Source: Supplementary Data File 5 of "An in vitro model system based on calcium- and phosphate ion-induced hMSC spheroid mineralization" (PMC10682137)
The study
The authors let human bone marrow-derived mesenchymal stromal cells (hMSCs) aggregate into spheroids in thermoformed polycarbonate film microwells, about 500 µm wide and 300 µm deep, coated with Pluronic F108 so that cells do not attach, and without any added matrix. They culture the spheroids in basic medium or with added calcium, phosphate, dexamethasone or small molecules, and study mineral deposition and bone-related gene expression.

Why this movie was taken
It follows the behaviour of spheroids over time by live-cell imaging, alongside fixed-sample electron microscopy and immunolabelling. It is a single bright-field view with no fluorescent marker; grey levels are transmitted light only. The blue arrow was added by the authors. Each frame is stated to be 10 min of culture time, but the file holds many repeated frames (197, about 47 distinct), so the total duration is uncertain. The medium for this movie and the age of the culture at the start are not stated. No scale bar or clock is visible in the frames seen.

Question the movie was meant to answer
How do a spheroid and the space around it look over time in culture, and what, if anything, changes?

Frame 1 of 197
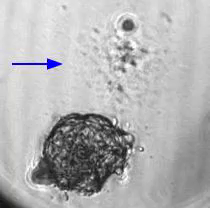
The system is a ball of human bone marrow stromal cells in a non-adhesive microwell. Because Pluronic F108 denies them a substrate, the cells hold on to each other. In other MSC spheroids cadherin-based contacts strengthen while integrin-matrix adhesion weakens (PMC5431137), and actomyosin contraction is thought to make the tissue condense (PMC6189739). Stromal cells also secrete collagen and vesicles, and under osteogenic conditions they can deposit calcium phosphate. The movie asks whether this tissue and the fluid around it stay stable or change.

Here aggregation is already well advanced: the cells form one dense, light-scattering mass whose individual borders are mostly lost. Its dark rim may reflect surface cells under tension, though a curved edge also refracts light. The body at its lower flank is paler, smooth and haloed, like the free cell beyond the patch, so it is probably a separate small aggregate lying against or across the spheroid rather than a lobe of it. Small, rounded, refractile bodies cling to the opposite margin, perhaps loosely held cells or blebs from dying ones.

Away from the spheroid, the region the authors mark holds a diffuse patch of fine and clumped particles, with a separate round, dark, haloed body beside it. The particles could be cell debris, secreted matrix or mineral; transmitted light alone cannot tell these apart, and one frame cannot show whether they are accumulating.

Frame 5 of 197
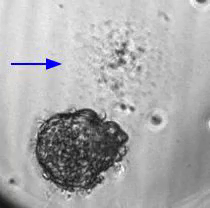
The small haloed aggregate that lay against the spheroid has most likely drifted off, as loose cells can where Pluronic gives them no anchorage. The lower flank where it sat is now a smooth, continuous curve, and haloed bodies have appeared elsewhere in the well, one of them at the edge of the view. On the opposite shoulder a blunt, notched and unusually dark bulge stands out. It could be part of the spheroid turned into profile, or another loose aggregate overlapping it. The surface texture also no longer matches, so the spheroid may have rolled as well. Only one imaging interval separates the two views, and its true length is uncertain, but that is little time for one lobe to be absorbed while another grows.

The particle patch stays in the same part of the well, yet few of its individual clumps can be matched between the two images. The particles are therefore loose enough to be rearranged, although they remain together. There is no clear accumulation yet. The round body beside the patch has gone, and a similar one now lies near the spheroid; these are probably loose cells or dead-cell remnants drifting in the medium, though their identity cannot be traced across the gap.

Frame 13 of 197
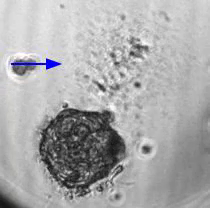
The spheroid is roughly the same size but rounder in outline, and a dense zone has formed on the flank that bore the bulge. This zone transmits only about half as much light as the rest of the spheroid, as expected where two cell masses overlap. A loose aggregate lying over or under the flank would explain it; cells crowding together as surface contraction pulls the bulge in is the alternative. The notched bulge first broadens into low shoulders, then leaves a blunter flank with a small knob, while the dense zone stays on the same side. Curved, whorled texture is now clearer, perhaps elongated cells wrapping the surface, but focus also affects this.

On the lower flank, a thin, pointed process appears, followed by a shorter, thicker rod with a blunt end. It may be a surface cell extending and retracting where Pluronic offers no grip, or a loosely attached fragment turning.

The particle patch persists and more dark clumps now lie on its side toward the spheroid, but its pattern is almost wholly rearranged between images while nearby marks stay fixed. Fluid movement or unseen cells could shift loose particles; mineral growth is not shown. A two-lobed, haloed body has also appeared, probably drifting loose cells.

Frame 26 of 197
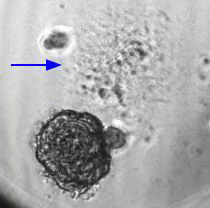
A small cell aggregate slides out from behind or in front of the spheroid's flank. The dense zone there first draws to a dark point, then a paler knob emerges and becomes a round body joined to the flank by a narrower neck. Its pale, smooth, haloed look resembles the free cell bodies in the well rather than the spheroid's own tissue, so the dense zone was probably the two masses overlapping. Cortical contraction in the main mass squeezing out poorly integrated cells remains a weaker alternative. The spheroid's own mass is meanwhile rounder, and concentric texture is clearer near its edge, consistent with flattened cells wrapping the surface, though tilt and focus could also reveal it.

The rod on the lower flank has gone, while small bodies still cling there. The two-lobed free body moves to the edge of the particle patch and turns with its lobes still together, suggesting cells adhering to each other.

Particle clumps keep regrouping, but there are also more of them: dark particulate material covers about a fifth more of the patch region than at the start of this interval. Focus may contribute, and its composition remains unknown.

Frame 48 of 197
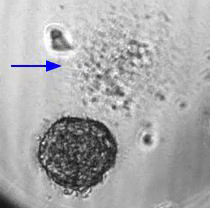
The small aggregate leaves the spheroid, whose remaining outline is smooth and rounder. The neck gives way early, leaving an irregular cell cluster and a smaller body beside an intact margin. The two touch again, then part: the small one becomes a round, haloed, probably single cell that then stays in one spot, while the cluster moves quickly away and leaves view. Weak cell-cell adhesion at the neck probably yielded to fluid motion or cortical tension, with Pluronic offering no hold. The clean margin left behind suits an aggregate that was only touching the spheroid, so active squeezing-out is unproven. The spheroid's own outline changes little in area once the aggregate is clear.

The flank briefly bulges to a point and then smooths, which fits surface tension rounding the tissue, though rotation could contribute. Small bodies still cling below.

By the particle patch, the two-lobed body compacts, then becomes angular with a tapered corner, suggesting living cells changing shape rather than passive drift. The patch covers somewhat more of its region by the end, and from about the time the cluster leaves, its clumps begin to keep their places from one image to the next. Particles may be settling or sticking together; a short rod appears only briefly.

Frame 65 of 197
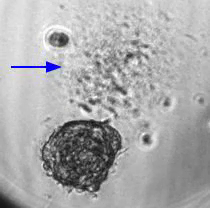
The spheroid loses its round outline and becomes smaller, its silhouette falling by about 12% in this interval. A broad shoulder builds on the side facing the lone rounded cell, while the flank below it straightens and ends in a blunt corner. Curved bands run parallel to that edge, as expected if elongated surface cells are pulling unevenly on a still-pliable tissue; rotation of an asymmetric mass could also expose this shape. Compaction, cell loss or a turned viewing angle could each explain the smaller outline.

The surface remains active. Small rounded bodies cluster on the opposite flank and then largely flatten or shift along it, while short spikes come and go, consistent with blebbing or probing cells that find no grip on Pluronic.

The two-cell-like body alternates between angular and rounded forms, ending as a smooth oval with two dark zones, which supports living, contractile cells. The lone cell stays round and still.

The particle patch gains material, and about half of its pattern now carries over between images. Near the spheroid, some clumps become larger and elongated, with a similar slant. Matrix strands, fluid alignment or hidden cells might explain this; mineral growth remains unproven.

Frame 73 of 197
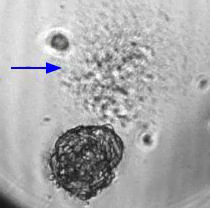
The spheroid keeps remodelling its surface rather than settling into a ball. The shoulder first becomes a smooth, dark cap overhanging the flank. By the end this side is a broad curve of long, parallel, cell-like bands, with a notch below it and a tapered lower end. Elongated outer cells are probably sliding and contracting as a sheet, although the spheroid also shifts away from the particle patch by nearly a tenth of its width and may have rolled, exposing a different face. A clear, thin-walled blister now rises beside the cap, most like a membrane bleb, though a lifted cell edge is possible.

The two-cell-like body opens into two unequal lobes, then becomes one round disc: the partners have re-compacted, or are now seen end-on. The lone cell beside the spheroid holds its place, but a settled or stuck cell would do so even in moving fluid, so gentle flow is not excluded as a cause of the spheroid's shift.

Most of the slanted clumps near the spheroid have dispersed or regrouped, which weakens the suggestion of matrix strands and argues against fixed mineral at that spot, while about half of the wider patch pattern persists.

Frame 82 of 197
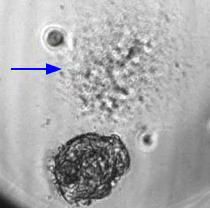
The spheroid moves bodily away from the particle patch and slightly toward the lone cell, which stays put. Uneven pulling by its surface cells, slipping on Pluronic, could shift its balance and make it tilt or roll; fluid motion could also nudge it, since a cell resting on the floor would not report that. Its outline first draws up toward the patch, then becomes broader and oblique with a flattened top. The long parallel bands fade and a rounded dense zone appears on the opposite flank, which suggests some rotation, yet the notch with its small bodies persists, so a complete turnover is unlikely.

The clear blister swells into a dome, then is smaller and lies at the shoulder. A single bleb typically expands for 10-30 s and retracts within 1-2 min (PMC4632591), far less than the time between images, so repeated blebbing or a lifted cell edge fits better than one bleb growing and shrinking.

The two-cell-like body stays a compact disc and edges away from the patch. The particle pattern now partly carries over from image to image, and one elongated clump in the middle holds its place while many neighbours still regroup. Some particles are evidently becoming fixed to each other or to the floor; their composition remains unknown.

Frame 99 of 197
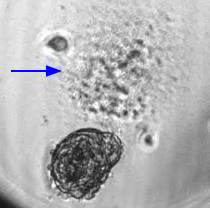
The spheroid is still pliable and still getting smaller: its silhouette falls by about 12% while a side lobe disappears into a smooth outline and then returns. A concentric band of cells first separates a rounded main mass from a lobe facing the lone cell; the outline then closes into an oval, before a lobe and the notch below it reappear on the same flank. Surface tension relaxing and reforming could do this, but rocking of a permanently lobed mass fits at least as well, so a smoother outline is not evidence of absorption. While it is oval, bright, rounded bodies dot several margins and later become fewer on the upper flank, suggesting blebs or loosely held cells.

The two-cell-like body turns squarish, rounds up, then forms a tapered point while moving along the patch edge, supporting active contraction and perhaps probing for grip.

A compact dark particle clump appears near the spheroid and holds its place, as does the earlier elongated one, and most of the patch pattern now carries over between successive images. The particles are probably cohering or sticking to the floor, since neighbouring clumps also look more distinct; focus may contribute, and mineral remains unproven.

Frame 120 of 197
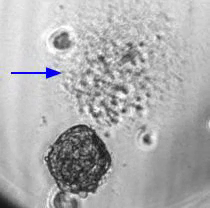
The spheroid's side lobe gradually merges with the main outline, which becomes nearly round and then angular, with a broad dark band along that flank. Surface cells probably draw the lobe in under actomyosin tension. The band could also be the lobe turned to overlap the main mass, so incorporation is not proven. The silhouette ends slightly smaller than it began.

As the lobe shrinks, its edge bears fine spikes, then a bright finger-like projection. A small refractile body next lies free beside it and is soon gone, as if a bleb or loosely held cell fragment had been shed.

A larger rounded body enters from the well margin and reaches the spheroid's lower edge. It may be the cluster that left earlier, now compacted; contact is plausible, fusion is not shown. The two-cell-like body rounds, turns angular, then shows lobes again, so its partners have not permanently merged.

Particles extend closer to the spheroid, where a round clump appears only briefly. After one rearrangement early in the interval, the patch steadies: the central elongated clump and most of its neighbours now keep their places. That fits particles cohering, caught in matrix or stuck to the floor, and mineral can no longer be argued against on grounds of movement.

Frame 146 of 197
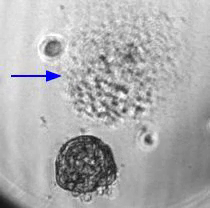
The spheroid does not fuse with the larger body that reached it. That body skirts the lower edge, touching or overlapping it again on the lone cell's side, then lies clear as a tapered oval with internal bands, reaches the well margin and is gone. It is probably a small aggregate whose brief contact, if any, formed no lasting cadherin adhesion, though the two may merely have overlapped in depth.

The silhouette falls by about 13%. A step-like lobe and notch return on the flank the aggregate has just left, so the earlier merging was not lasting. The flank then fills out again, as expected from either contractile surface cells or rocking of a lobed mass. On top, the surface rises to a peak, then a dark tuft; when the margin smooths, a small body lies free there, probably a shed fragment. Clear, rounded bodies gather along the lower edge, suggesting blebs or loosened cells, with death possible but unproven.

The two-cell-like body tapers to a point, then rounds while moving along the patch edge, consistent with protrusion and retraction. The patch is now largely fixed: its slanted and elongated clumps keep their places through the interval, even as the aggregate passes through the well. They are cohesive or held to the floor, whatever they are made of.

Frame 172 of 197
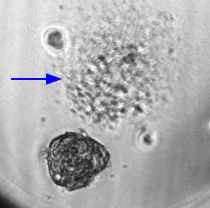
The spheroid turns over or reshapes again, and its loose surface bodies help tell which. The clear bodies along the lower edge shift onto the flank facing the lone cell, next to a bright strip of lifted or loosely held surface, before most are lost from view. That order fits rotation carrying them round, though shedding or reabsorption could remove some. A notch then deepens below this flank, and a pointed lobe with curved cell bands forms above it. Surface contraction may sharpen the lobe, but a turning, permanently lobed mass remains a strong alternative. Small bodies appear late on the opposite margin. Through these changes the silhouette falls by about another 9%.

The spheroid slips away from the lone cell, which again stays still. The two-cell-like body stretches toward the patch, becomes angular, then lobed, as it moves farther along the edge, supporting sustained contractility.

Most of the particle patch holds its pattern while only finer particles flicker or shift. It is no longer gaining much material over its main area, so it now behaves as a settled or bound deposit; its composition, including mineral, remains unknown.

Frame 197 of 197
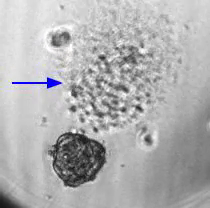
The spheroid ends rounder and smaller in outline, but still not settled. Its pointed lobe broadens, drops toward the lower flank, stands out again beneath a shallow notch, then shrinks into a blunt curve. A double contour now runs along both flanks, probably flattened surface cells wrapping the mass. The lobe's wandering fits rocking as well as surface contraction. The silhouette falls by about 15%, with the last view the smallest; both its long and short axes are shorter, continuing the decline of earlier intervals, so a turned viewing angle alone is unlikely to explain it, and compaction or loss of material is probable.

On the margin away from the lone cell, clear rounded bodies repeatedly change in number and size, consistent with blebbing or loosely held cells; death remains possible. The lone cell stays put, while the two-cell-like body rounds, becomes angular, then ends two-lobed, still contractile.

The main patch stays fixed, and change is confined to its edge: a rounded dark body appears there, moves along it and stops, and further discrete clumps appear toward the spheroid, one of them fixed in place. This is local addition to a bound deposit rather than growth throughout. Debris, matrix or mineral could each do this; a calcium or mineral stain would be needed.

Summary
Bone marrow stromal cells denied grip by Pluronic hold on to each other, and the tissue they form is shaped by cell-cell adhesion, probably cortical tension, and its freedom to roll. The file holds 47 distinct images, each repeated four or five times; the paper's formation movie is repeated the same way. If the stated 10 min separates distinct images the movie spans nearly 8 h, if it separates file frames about 33 h, so events are placed here by frame.

At the start the spheroid is large, ringed with refractile bodies and partly overlapped by loose aggregates. One emerges beside it by frame 26 and leaves by frame 48, dropping a single cell. From about frame 48 the spheroid shrinks steadily while its outline alternates between rounded and lobed, from reshaping, rocking or both. Around frames 120-125 a larger body reaches it but leaves without fusing. By frame 197 the silhouette is 53% smaller than at frame 30, when no aggregate was attached, and about 61% smaller than at frame 1.

The particle patch changes in two ways. Its visible material roughly doubles, mostly before about frame 65, then levels off. Separately, it stops moving: early on few clumps can be matched between images, whereas after about frame 120 most of the pattern stays in place.

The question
The movie answers partly. The spheroid becomes smaller, keeps a mobile surface and probably sheds bodies, as frames 1, 48, 73, 120 and 197 show. The space around it gains particles that turn from a loose suspension into a fixed deposit, close to the estimated centre of the well, as expected of material settling in a rounded floor. Composition and origin are not shown. In the formation movie a smaller particle patch appears beside newly compacting spheroids, so a patch alone does not show mineralisation. In the paper's day-10 electron microscopy, a spheroid in basic medium is surrounded mainly by membrane-bound bodies with a few dark clumps, whereas those given calcium, or phosphate plus dexamethasone, carry abundant dense granules inside and around them. Debris, vesicles, matrix and mineral all remain possible here, and without a stated medium the patch cannot be tied to osteogenic conditions.

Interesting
First, the shrinkage and the deposit do not run in step: most particles appear before or early in the shrinkage, and the spheroid goes on shrinking after the patch levels off. Shed material is therefore unlikely to be the whole explanation. hMSC spheroids in similar microwells shrink strongly up to 24 h and slowly to 96 h, often attributed to lack of proliferation, apoptosis or autophagy (PMC12522083), and primary hMSC spheroids show autophagic vacuoles from day 1 (PMC7266346); actomyosin compaction is another route (PMC6189739). The smaller outline is certain, its cause is not. Light-sheet volumetry with nuclear, death and autophagy markers, with and without a myosin inhibitor, would separate these.

Second, the lone rounded cell holds its place from frame 43 to 197 while the spheroid moves. It may be anchored to deposited matrix or a coating defect, or simply have settled, perhaps dead. I am confident of the immobility only. Viability dye, fibronectin staining and gentle flow would test this.

Third, the particles become fixed, which could mean cohesion, entrapment in secreted matrix or cementing by mineral. A calcium dye with collagen labelling, followed by gentle flow with and without a calcium chelator, would distinguish them. Meanwhile the two-cell-like body keeps changing shape at the patch edge, so living cells nearby might contribute.

